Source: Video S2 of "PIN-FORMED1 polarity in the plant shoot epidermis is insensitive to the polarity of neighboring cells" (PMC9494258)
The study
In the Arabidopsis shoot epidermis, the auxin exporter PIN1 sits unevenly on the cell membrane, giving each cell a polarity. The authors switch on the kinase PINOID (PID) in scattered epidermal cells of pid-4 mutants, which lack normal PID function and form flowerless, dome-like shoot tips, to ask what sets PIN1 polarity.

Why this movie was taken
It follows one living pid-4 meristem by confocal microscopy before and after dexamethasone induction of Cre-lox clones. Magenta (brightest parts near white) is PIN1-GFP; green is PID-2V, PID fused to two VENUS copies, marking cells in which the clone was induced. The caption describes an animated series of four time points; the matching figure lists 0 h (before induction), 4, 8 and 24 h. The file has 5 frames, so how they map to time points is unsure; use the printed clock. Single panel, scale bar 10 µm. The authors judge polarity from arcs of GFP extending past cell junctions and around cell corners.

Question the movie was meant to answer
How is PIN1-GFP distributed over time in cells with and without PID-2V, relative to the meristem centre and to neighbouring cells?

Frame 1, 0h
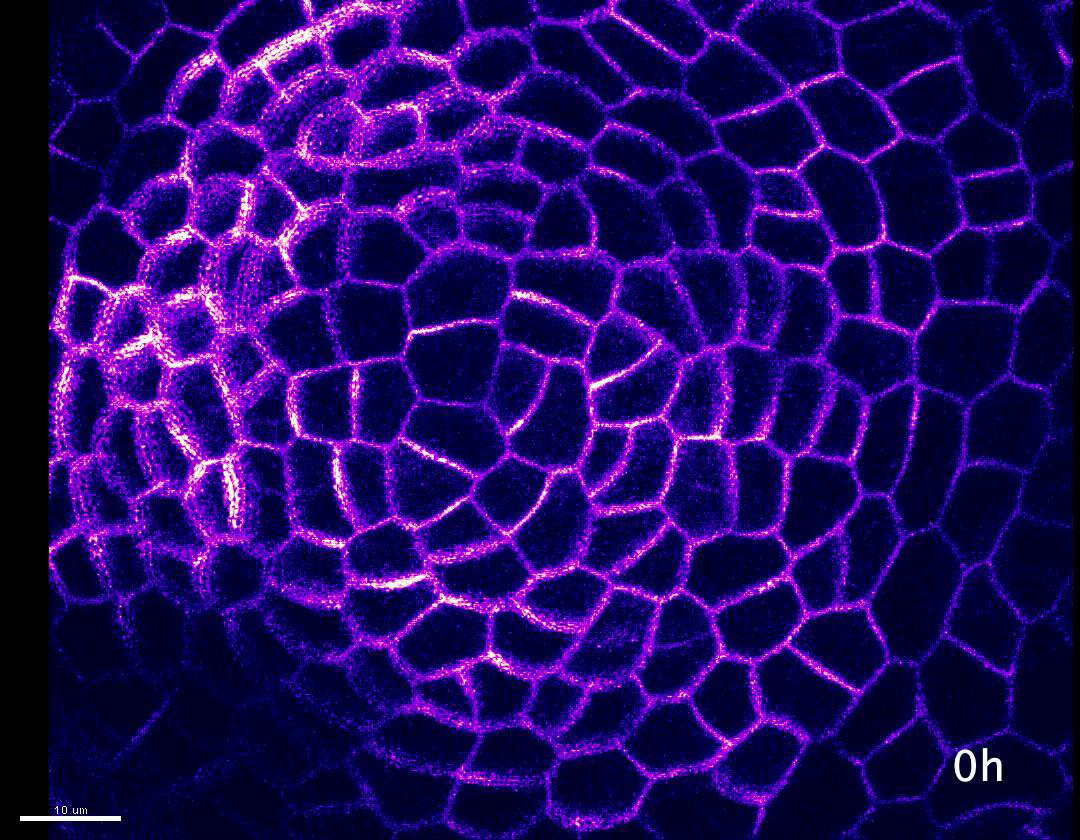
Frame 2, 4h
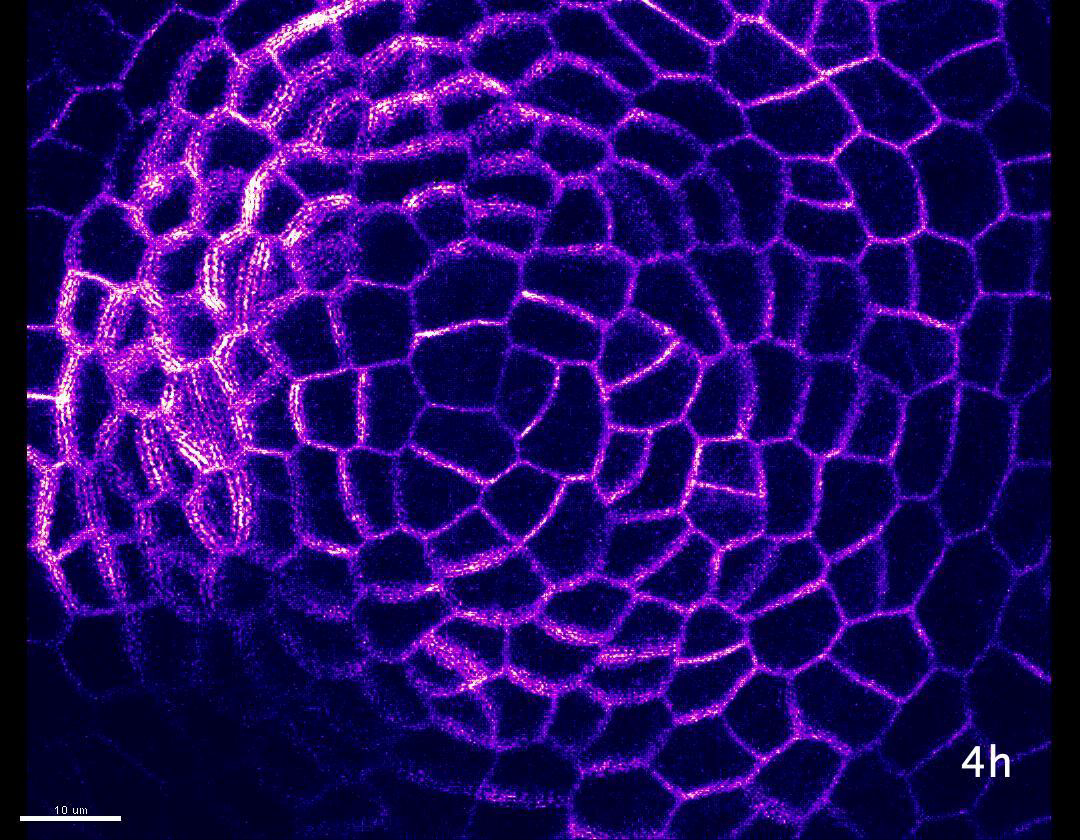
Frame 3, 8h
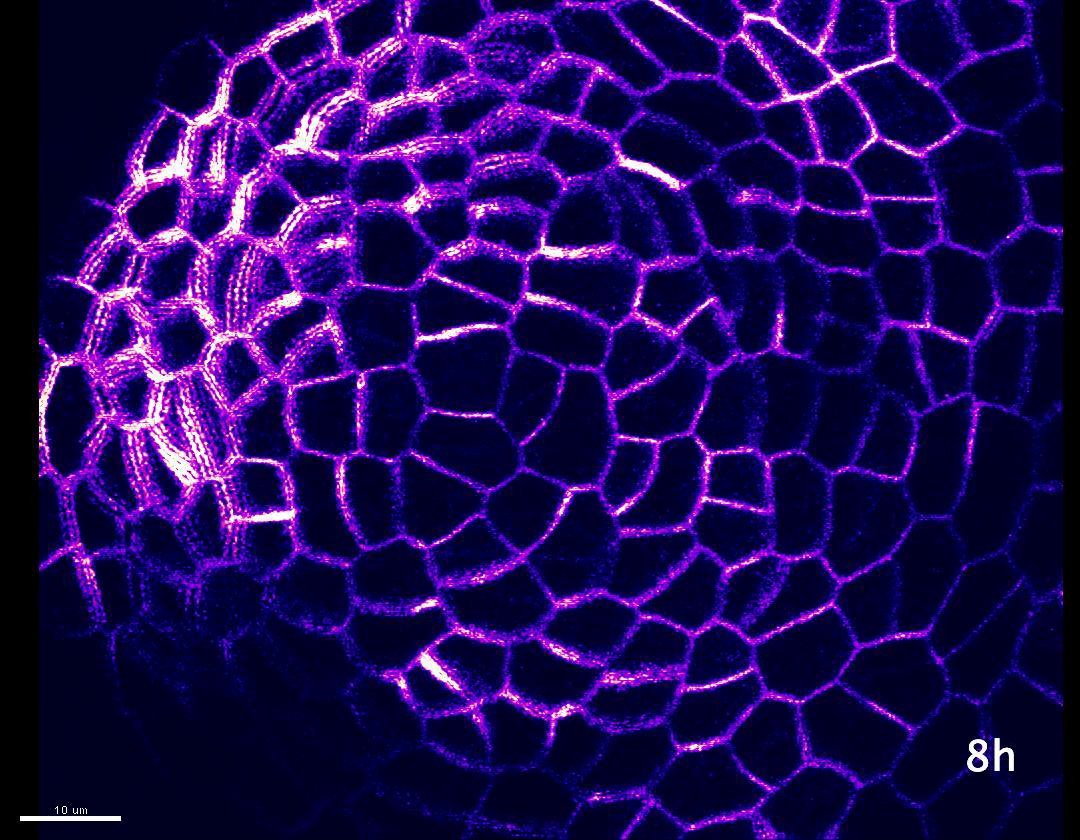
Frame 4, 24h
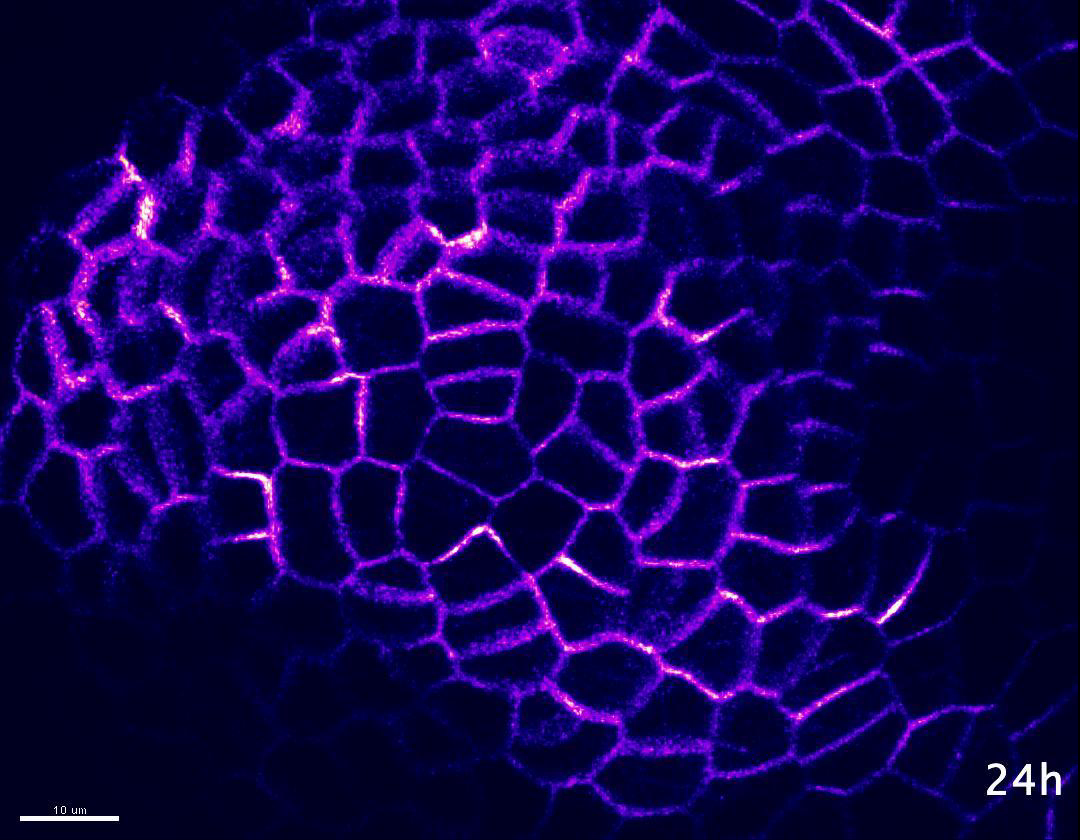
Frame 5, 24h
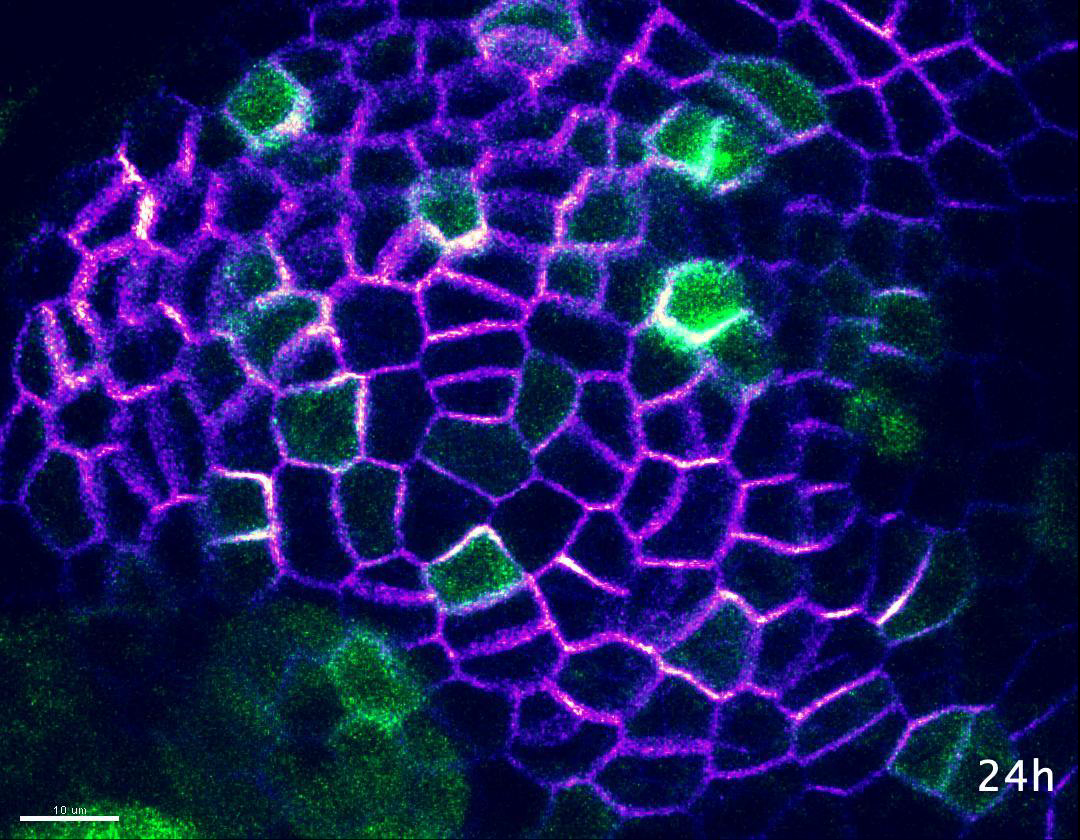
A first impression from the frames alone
Clone arcs point toward a common central region, where PID-2V cells appear unpolarised. Seen: PID-2V cells on different sides of the dome carry their strongest PIN1 arcs on centre-facing walls. Single-cell tracking shows a real change in two of them: the inner-to-outer ratio goes from about 0.7 to 1.2 just below the centre and from about 0.8 to 1.8 on the flank. Weak PID-2V cells near the centre show no clear arc. Inference: a tissue-wide radial cue survives loss of PID and the flowerless state, PID sets only the sign of the response, and the cue has no direction at its centre. An auxin, peptide or mechanical gradient centred on the tip could provide it. This differs from pointing toward or away from neighbouring clone cells.

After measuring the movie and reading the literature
PID-expressing cells point PIN1 at the tip centre
In one mutant shoot tip, 17 of 18 hand-picked cells in which the kinase PID was switched back on carried more of the auxin exporter PIN1 on the side facing the tip's centre, as the source paper already draws and counts; whether cells at the centre itself lose direction cannot be told from three dim cells.

Two tests the full claim needs cannot be run here: bright PID cells exactly at the apex, and separation of the two membranes in each shared wall. A third came out against my measure: it does not recover the outward PIN1 that the authors score in cells without PID (46 of 85 unlabelled cells inward at 24 h, 76 of 153 of all cells at 0 h). So I can say where clone cells differ from others, but not show by this measure that they started outward.

The observation holds. In the 24 h image, 17 of 18 hand-picked PID-2V cells had PIN1 weighted toward the centre, including 7 of 7 bright ones within 45 degrees. Choosing cells automatically weakens this, to 12 of 15, 15 of 21 or 20 of 29 depending on threshold, but every version differs from unlabelled cells. The fitted convergence point for all clones spans the authors' asterisk and beats 1,000 rotated and 1,000 shuffled sets. Clones do not point to the nearest other clone (0.18 against 0.75). In 5 of 5 tracked clones the inner-to-outer ratio rose by 24 h, although 2 of 5 were already above 1 at the start; 2 of 2 unlabelled cells did not rise.

The centre claim is weak. Only three labelled cells lie near the centre, all dim. Their polarity strength falls in the range of ten unlabelled cells around them, and strength grows with distance in labelled and unlabelled cells alike. The authors mark two of the three as unclear, give the third an arrow, and mark other unclear cells on the flank and top. A bright clone only 10 um out is polarised, and in Fig S1K arrows lie close to the asterisk. Dim PID, late onset and central geometry are all as good or better explanations.

The main meaning is the paper's own. Fig 2I shows the arrows, Fig 2N counts nearly 80% apical among 124 clone cells, Fig S1 repeats it in a second field, and the graphical abstract draws the pattern. The Discussion already considers mechanical and long-range cues. PID as a basal-to-apical switch is older.

Seen: inward PIN1 in PID cells of this meristem, rising by 24 h. Untested: what the axis is made of, whether PID sets only its sign, and what happens at its centre. In the other movie, a late large clone converges within its own bulge, so the tip need not always be the target. What is new is a convergence fit in one meristem: low interest.

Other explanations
1. Brightness gradient or projection bias: mostly excluded at 24 h (unlabelled 46 of 85 inward, cos 0.03), though cells within 30 um lean slightly inward before induction (44 of 68). 4%.
2. Green bleed-through: the PIN1-only frame lacks the green outer rims; sequential scanning. 2%.
3. Following other clones: cos 0.18 vs 0.75 for the centre. 4%; may matter in large late sectors.
4. Shared walls: an inner neighbour's outward PIN1 lights the clone's inner wall. Not separable in this movie; plasmolysed cells in Fig 2K-M support opposing polarities in neighbours. 5% as the whole cause.
5. Near-centre cells: low or late PID, or low polarity common to central cells, about 75%; directionless cue about 12%. Against the dose reading: strength does not follow PID signal significantly (rho 0.30, p=0.19, n=21). For central geometry: strength rises with radius in clones (rho 0.60) and unlabelled cells (rho 0.35). Against a directionless centre: bright clone 160, 10 um out, is polarised, and Fig S1K arrows lie close to the asterisk.

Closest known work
PMC9494258 (source, opened): nearest; same cells, arrows and conclusion. Left as new: only the numerical convergence fit and the untested reading of three near-centre cells.
PMC10691239 (opened, passages): states that PID is a binary switch of PIN1 from basal to apical, citing Friml 2004 (not opened); shows a PIN1-GFP knock-in suppresses pid, a caution about reporters. No clone map in the passages read.
PMC12752488 (opened, passages): TMO5 clones draw PIN1 polarity in neighbours in mp tips; a different, non-cell-autonomous response.
PMC2957402 (abstract only): PIN1 and microtubules may share a biomechanical regulator.
PMC4969039 (abstract only): convergence within a proximodistal polarity field in leaves.

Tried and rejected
Needed tests that cannot be run here: bright PID clones at the exact apex, separation of shared walls, 3D apex position, a marker of the centre, any cue perturbation. Run: rotation and shuffle nulls, nearest-clone alternative, brightness normalisation, automatic selection sweep (weaker, still positive at every threshold), positive control for outward PIN1 (failed), unlabelled cells touching clones (cos -0.09, 20 of 41 inward) versus not touching (0.14, 27 of 46), which does not show a clear outward or clone-driven pattern. Hand exclusions: fragments, out-of-focus lower-left tissue, cells lit by a bright neighbour. Frames 4 and 5 are one 24 h image without and with green (red correlation 0.96). Display brightness differs between times, so only within-cell ratios were compared.

